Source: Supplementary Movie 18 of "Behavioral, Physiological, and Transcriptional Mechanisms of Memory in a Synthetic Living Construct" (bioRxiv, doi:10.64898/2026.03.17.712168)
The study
The authors make basal Xenobots, self-moving, ciliated, nerve-free tissue balls that form from Xenopus laevis embryonic ectoderm explants (animal caps) without sculpting or scaffolds. They study their movement, gene expression and calcium activity, with and without brief chemical stimuli.

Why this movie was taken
It belongs to the baseline part of the work, with no stimulus given. Embryos were injected at the 2-cell stage with mRNA for the calcium sensor GCaMP6s (green, brighter when calcium rises). Some were used to make Xenobots, filmed at day 7; others were kept as age-matched embryos, whose epidermis was filmed. The movie is a collage of six separate samples: i, ii, v and vi are Xenobots; iii and iv are age-matched embryo epidermis. Xenobots sat unembedded in an agarose chamber. Confocal microscope, 25X objective; the methods give one image every 10 s and 15 min per recording. Each panel has its own clock, and the clocks do not agree in the last frame, so panels may loop or run at different rates. Scale bars 100 µm.

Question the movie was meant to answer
What does resting calcium activity look like over time in individual Xenobots and in embryo epidermis, in strength and in timing between cells?

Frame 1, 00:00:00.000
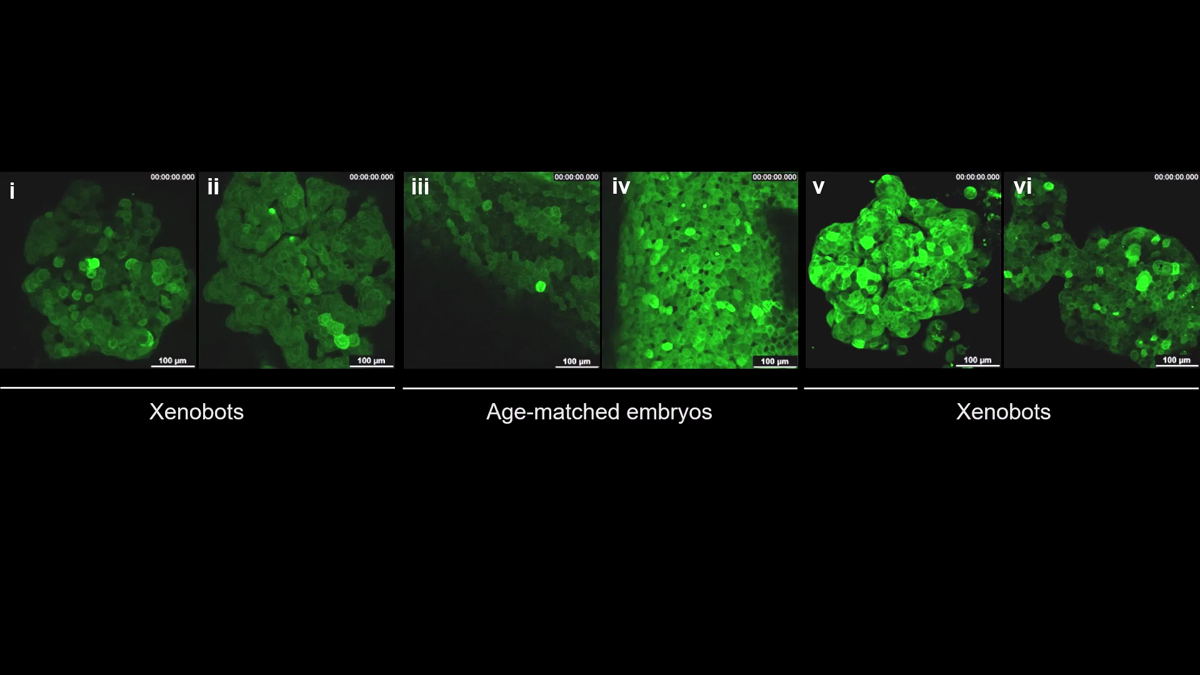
These tissues are resting ectoderm in two architectures: Xenobots, where explanted animal cap cells have built a free-standing ball, and the flat epidermis of age-matched embryos. From other work, Xenopus epidermis mixes mucus-secreting cells, multiciliated cells, ionocytes and small secretory cells; the cilia drive Xenobot swimming. Neither cell type nor cilia can be identified here.

Cells normally hold cytosolic calcium low by pumping it out or into the endoplasmic reticulum. Channel opening or store release raises it, and GCaMP6s brightens as it binds calcium. Gap junctions or secreted ATP could carry such signals between neighbours without nerves. The recording asks how strongly cells fluctuate unprovoked, and whether they do so together.

At the start, cells within each tissue differ sharply. In Xenobots i and ii, a few bright cells or small clusters stand out from a dim majority; lobed Xenobot v has many saturated cells beside dim neighbours, with rounded, probably shed, cells around it. Embryo iv's epidermis is a continuous sheet with scattered bright cells, while iii is dim except for one conspicuous cell. No tissue is uniformly lit, so no tissue-wide calcium rise is evident. A bright cell may have high calcium or simply have inherited more sensor mRNA; only change over time can separate these.

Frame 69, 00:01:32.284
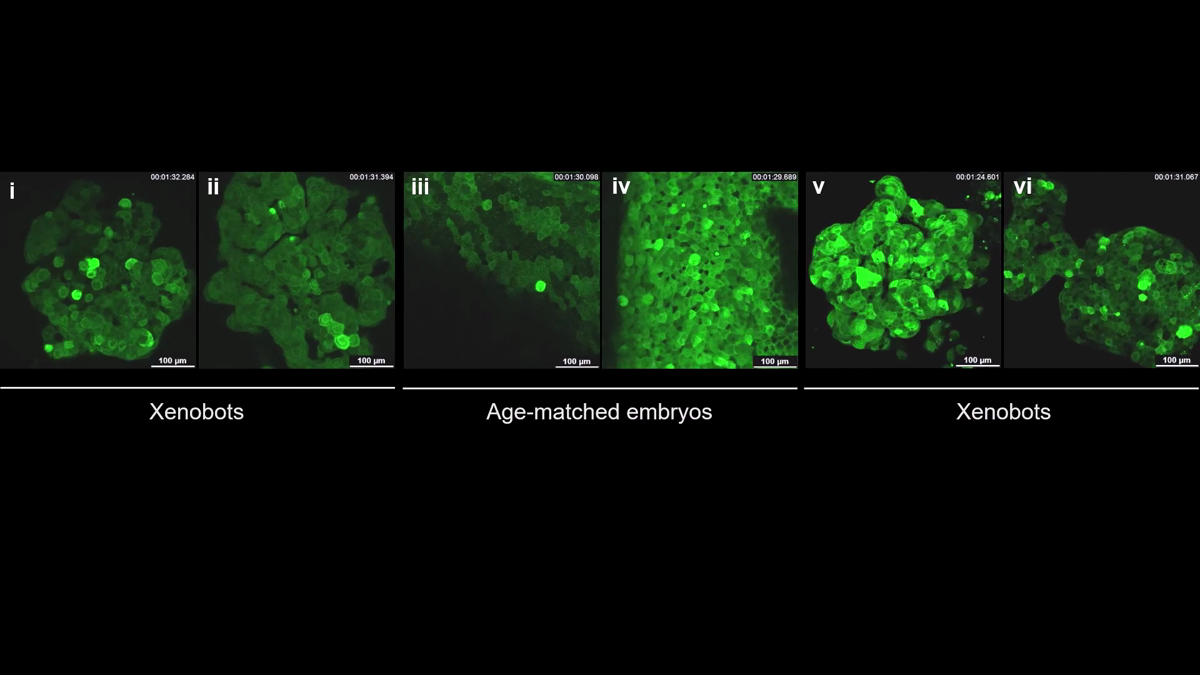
Individual cells in several of these tissues are producing brief calcium rises on their own, with no stimulus. In Xenobot v, a polygonal cell on the upper-left lobe dims within about 47 s while cells on the lower lobe light up, then fade by about 85 s. In vi, a bright cell near the top dims, a small central-lower group flashes, and by about 1:20 a cell at the outer edge brightens strongly. In i, two cells at the lower-left edge and a rounded cell left of centre, well apart, all light between about 1:20 and 1:32. Xenobot ii changes little. Epidermis iv exchanges its set of bright cells, whereas iii shows only a few faint, brief flashes.

Because outlines hold while cells switch in place, unequal sensor mRNA cannot explain these changes. It could still explain steady bright cells, such as iii's, as could sustained high calcium.

The rises are scattered, with no tissue-wide wave seen. Probably each cell opens channels or releases stores, then pumps calcium away. In younger Xenopus epidermis, comparable transients of about 20 s are cell-autonomous and occur mostly in multiciliated cells [PMC12274442; PMC11942550]; cell type cannot be read here.

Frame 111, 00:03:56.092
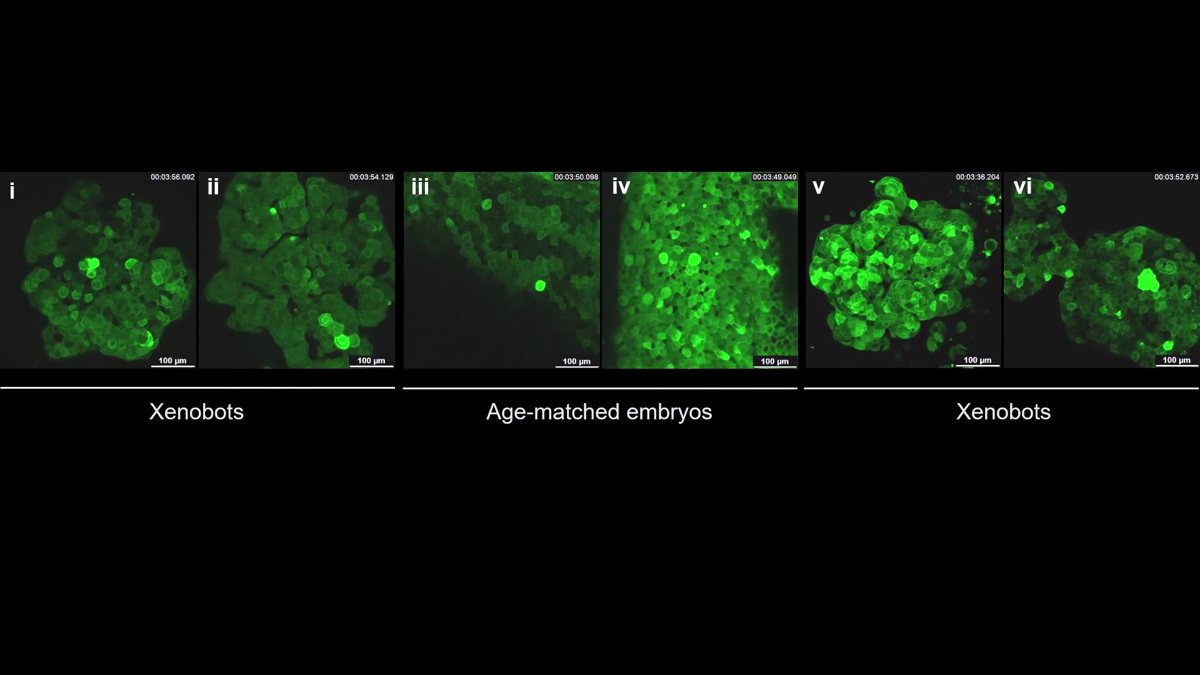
Calcium rises in resting ectoderm now show two durations. In Xenobot v, a large angular patch left of centre that has been bright since the recording began stays bright until about 3:17 on its own clock, then loses most of its saturated area by 3:36. A second region, right of centre, was also active from the start and is strongly lit around 2:00; it collapses by 3:36, while many surrounding cells change between samples. GCaMP6s unbinds calcium within seconds, so these plateaus probably reflect prolonged channel opening or repeated store release, ended when pumping wins. Their fall also rules out high sensor expression alone.

In vi, a compact central patch roughly triples its bright area within one imaging interval, between 3:42 and 3:52, reaching about 45 µm across. Gap-junction or ATP coupling could recruit adjacent cells at that speed, but saturation hides the borders.

Epidermis iv keeps exchanging scattered bright cells. In i, a small lower-right cell flashes near 2:03 and fades over the next minute or more, beside a persistent cluster that does not change; ii and iii change little. The range among Xenobots argues against one uniform resting rhythm, and no tissue-wide wave appears.

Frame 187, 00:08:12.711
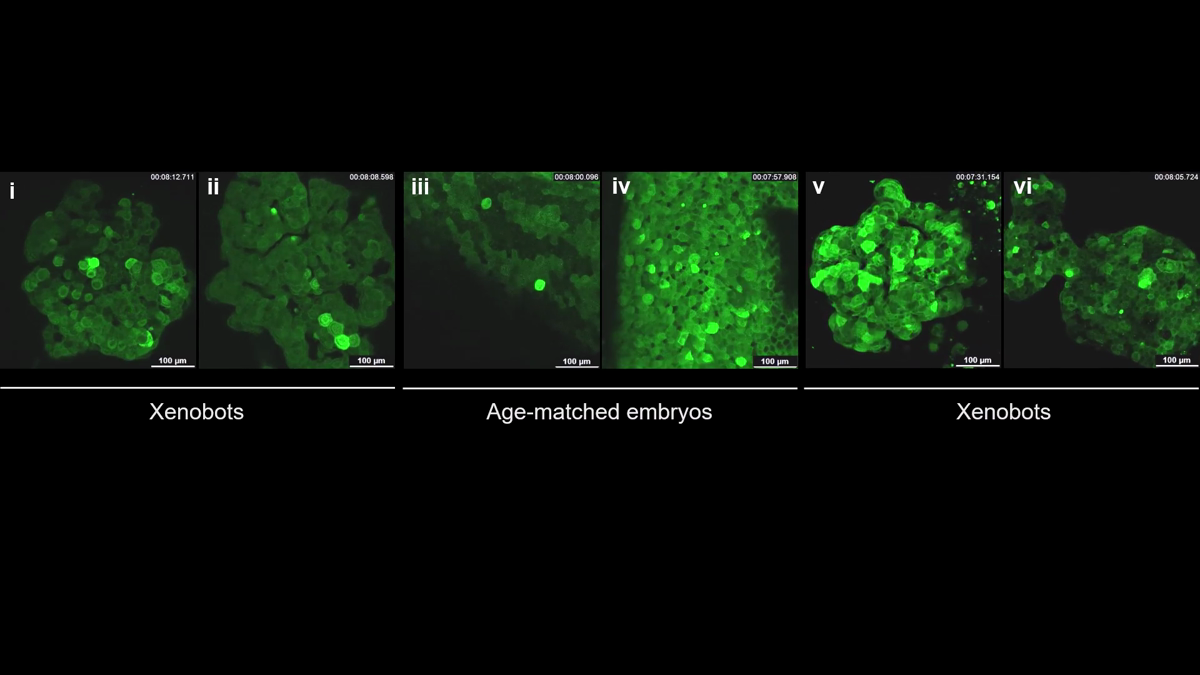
Resting calcium activity continues cell by cell, and in Xenobot v short and long rises now run side by side. A narrow wedge left of centre is bright throughout 4:23 to 7:31 on its own clock. Meanwhile, a polygonal cell below it fires repeatedly, near 4:23, 5:19 and 7:12, each time fading within a few tens of seconds. A neighbour to its left is bright from about 6:25 to 7:03 and fades by 7:12, and the cell adjoining the wedge relights at 7:21. Such mixed timing suggests that each cell sets its own balance of calcium entry or release against pumping.

In i, a cell at the upper edge saturates at 4:06 and has largely faded by 4:47, and the rounded cell left of centre rises in the same 10 s, about 240 µm away. Nothing between them lights, so coincidence is as likely as a shared cue.

In vi, the expanded central patch is back to its smaller core by 4:12, so that recruitment lasted only about 20 s. A group of cells on ii's upper lobe brightens between 6:06 and 7:07. In iii, the brightest cell falls by about a third from 6:50, is lowest at 7:10 and is bright again by 7:40, so its brightness depends partly on sustained high calcium. Epidermis iv keeps exchanging bright cells. No tissue-wide wave is seen.

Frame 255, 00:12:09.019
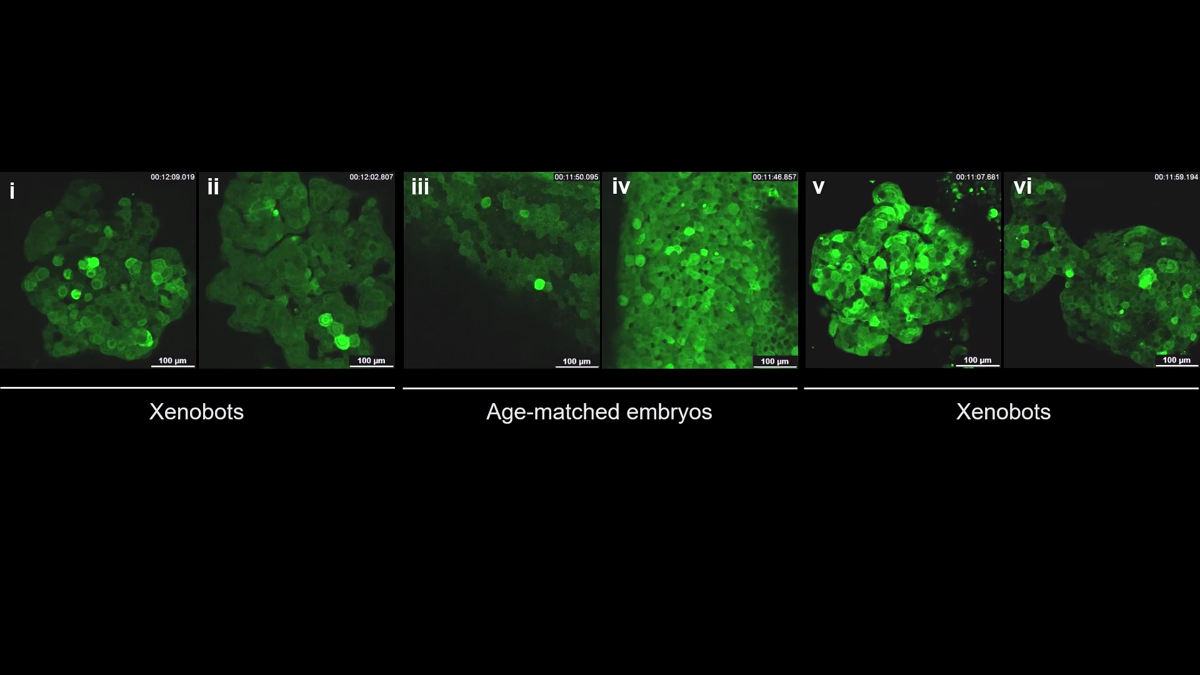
Resting ectoderm keeps producing local, self-limited calcium rises, and the quiet Xenobots are not silent. In ii, a group of cells on the upper lobe, beside the persistent bright spot, brightens from 11:22 and is spreading at 12:02. In i, a right-hand cell climbs from about 10:10 to a peak near 10:37 and fades over the next minute and a half, and two left-of-centre cells are lit by 12:09. Rare channel opening or store release would explain such sparse activity.

In v, the polygonal cell above the wedge loses its brightness by 8:08 and is bright again by 8:46, while other cells light at different times. The wedge weakens near 8:08–8:18 and again near 10:01, each time recovering within about half a minute, so its long signal is a series of renewals rather than one plateau.

In vi, the edge cell that fired near 1:21–2:01 fires again, saturating from 10:57 to 11:18 and gone by 11:59; one cell can therefore repeat after more than nine minutes. Epidermis iv keeps exchanging its bright cells, so this behaviour is not unique to Xenobots. The brightest cell in iii has recovered and stays at the display limit. Clusters remain local, consistent with limited coupling or independent firing; no tissue-wide wave is seen.

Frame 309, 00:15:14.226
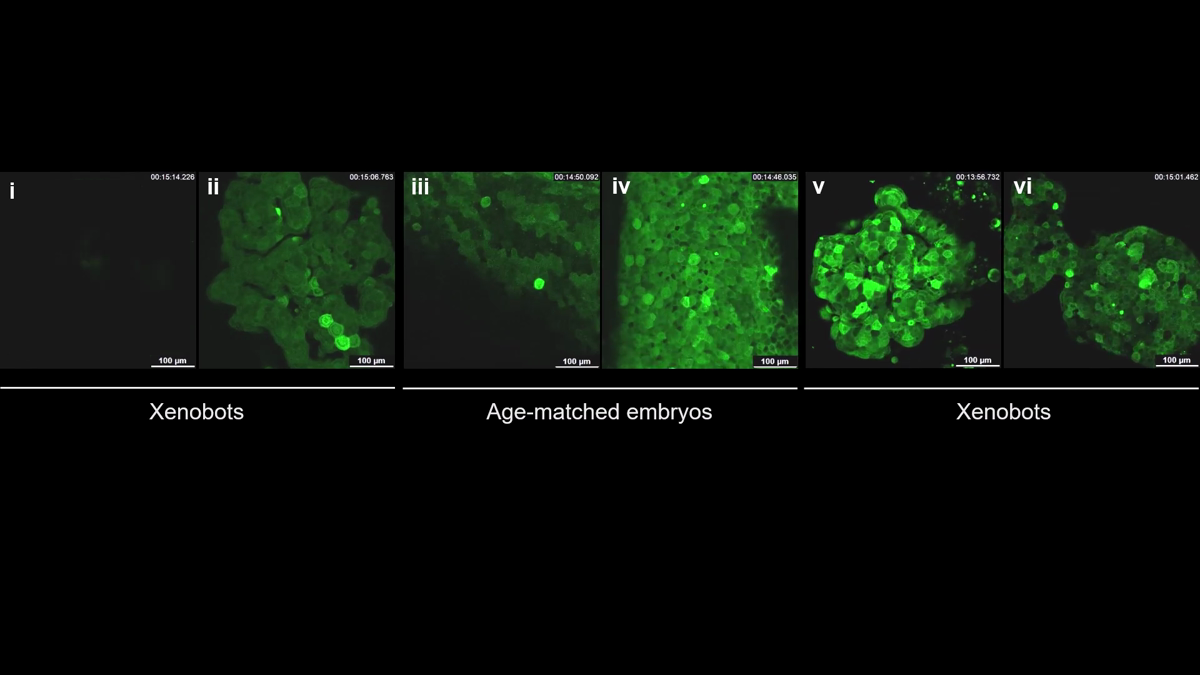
Xenobot i resolves single-cell calcium rises especially clearly. A rounded cell left of centre, already seen firing near 1:32 and 4:06, rises a third time from 11:58, peaks near 12:39 and is close to its neighbours' level by 13:41. The cell above it starts in the same image or one earlier but peaks at 11:58 and has already dimmed by 12:39, while the bright cluster nearby holds steady. A right-hand cell brightens gradually from about 13:52 to the end. Close neighbours thus recover independently, probably as each pumps calcium at its own rate; their shared start could be a common trigger or coincidence.

In ii, the rise on the upper lobe peaks near 12:33, then its left part fades and smaller cells around the persistent spot stay lit to about 14:35. A mid-body group brightens separately from 12:43 and is fading by 14:15. Epidermis iv lights a group of lower cells at 13:06–13:16, replaced by others by 13:46; v also keeps exchanging bright cells. In iii, the brightest cell dims a second time, lowest at 13:30 and recovered by about 14:10, so it is not simply a cell with more sensor.

Panel i's final blackout is the recording ending, since calcium-free sensor would still outline cells. No tissue-wide wave appears.

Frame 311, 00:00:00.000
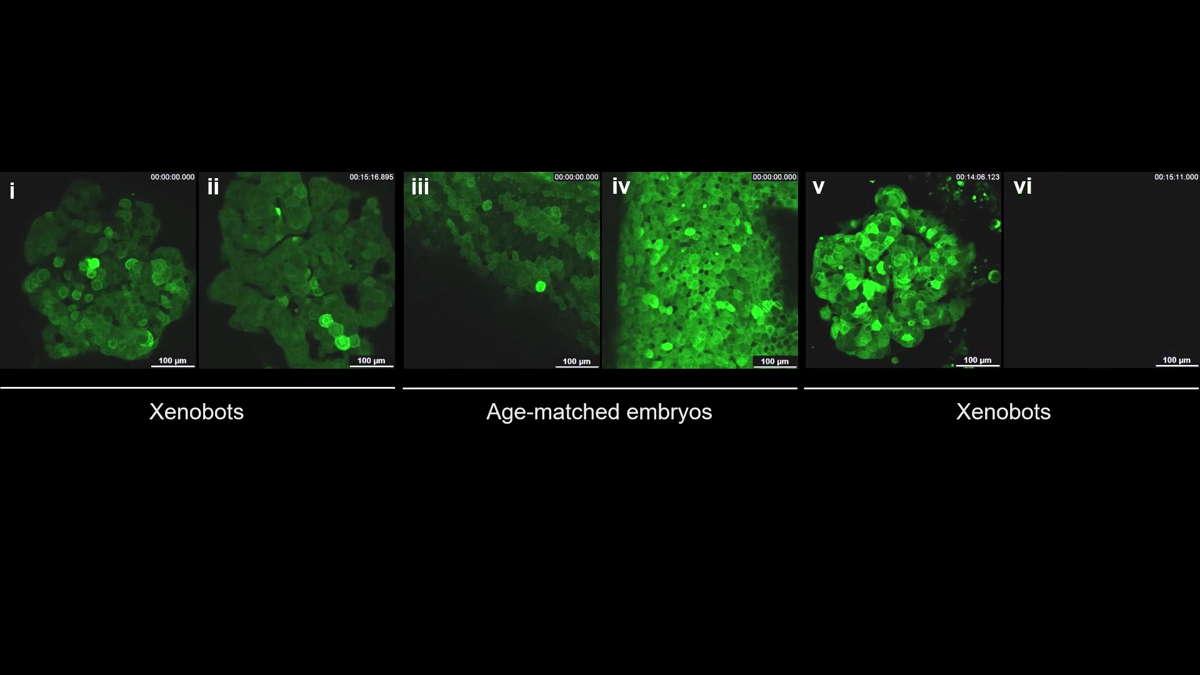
Only Xenobots ii and v supply new living time here, about 10 s each. Xenobot v still exchanges bright cells in that step: by 14:06 on its own clock, several cells on its left and lower lobes are bright that were dimmer at 13:56, while others have faded, within steady outlines. Many cells can therefore change calcium within roughly one imaging interval, as expected for channel opening or store release countered by pumping. At this sampling, any spread between neighbours would be missed. Xenobot ii does not visibly change.

Panels i, iii and iv have returned to zero, so their apparent jumps are not responses. Comparing the two ends of each recording, epidermis iv starts with a different set of bright cells from its last one. The brightest cell in iii is the same at both ends although it dimmed twice in between, so it returns to a high calcium level, probably on top of strong sensor expression. Iv also looks brighter at its start, by about 13% on average; bleaching or falling resting calcium could explain that. Panel vi's blackout is its recording ending, not calcium loss.

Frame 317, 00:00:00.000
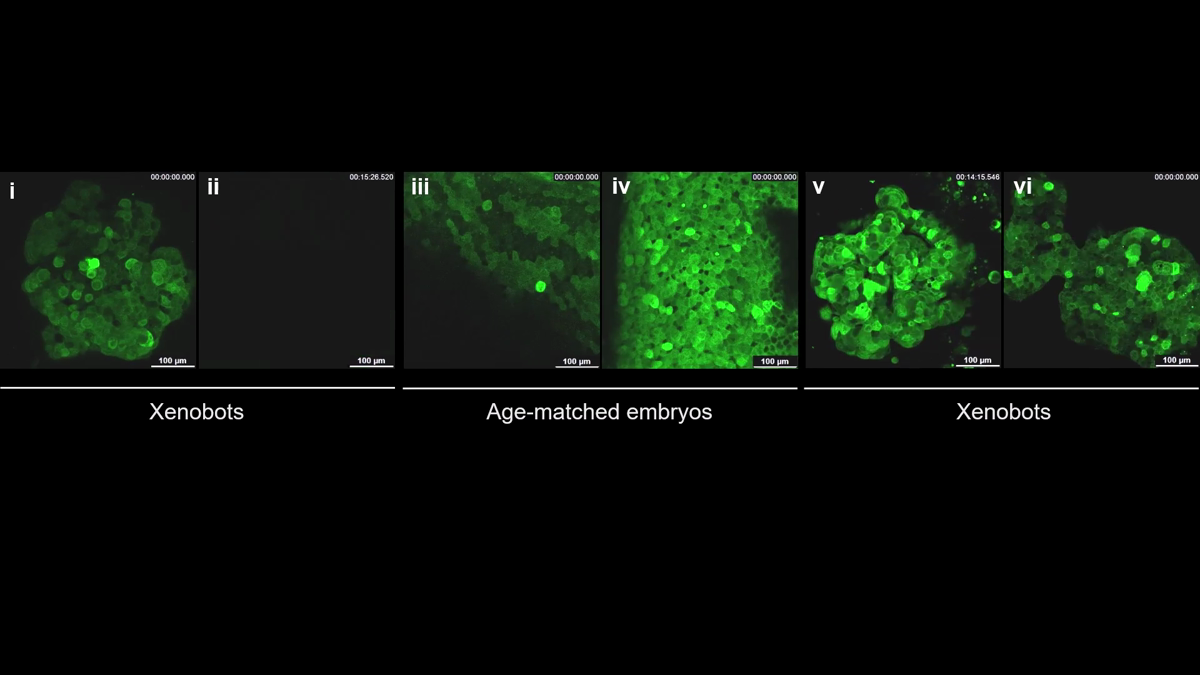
Only Xenobot v adds new living time, about 9 s. Its cells hold their outlines, and the bright set changes modestly, with the large patch left of the central cleft still lit. Sustained and shifting calcium signals therefore still coexist, with no coordinated rise.

Xenobot vi has returned to its start, so its reappearance is not a response. Its central patch is already bright and broad there. If this is the patch that later expanded from a smaller spot, its cells had elevated calcium before that rise and probably raise it repeatedly rather than firing once. To its upper right, one bright cell abuts dimmer neighbours at a sharp boundary. Weak coupling would allow that contrast, but unequal sensor level could also produce it, so a single frame cannot decide.

Panel ii's blackout is its recording ending. Panels i, iii and iv remain at zero and show no change. Across the sampled movie, resting activity is local and unevenly timed, in Xenobots and in epidermis iv.

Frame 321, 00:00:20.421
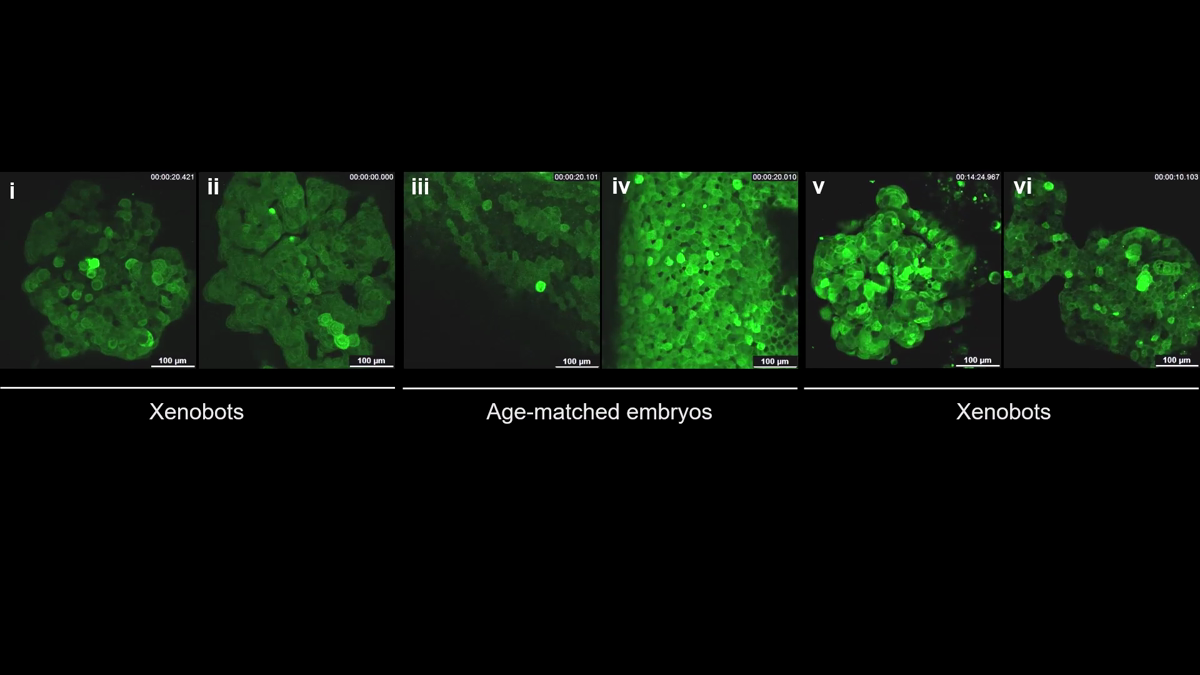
Cells in epidermis iv raise and clear calcium within about 10 s. This is the start of iv's recording replayed, now seen at nearly every imaging interval: several cells bright at zero, including a pair low on the left, have dimmed by 10 s. By 20 s a different set is lit, including a loose row across the middle. Such fast turnover fits brief channel opening or store release followed by prompt pumping. The row could reflect weak coupling or chance, since no front is seen crossing it.

In vi, the bright cell beside sharply dimmer neighbours also dims within 10 s while the central patch holds. High calcium therefore contributed to that contrast, which sensor level alone cannot explain, and the sharp border suggests weak coupling there.

Xenobot v alone adds new living time: part of the patch left of its cleft dims while cells to the right brighten. Xenobot i and epidermis iii barely change. Xenobot ii has simply restarted, with a chain of bright, rounded cells whose calcium and sensor levels cannot be separated here.

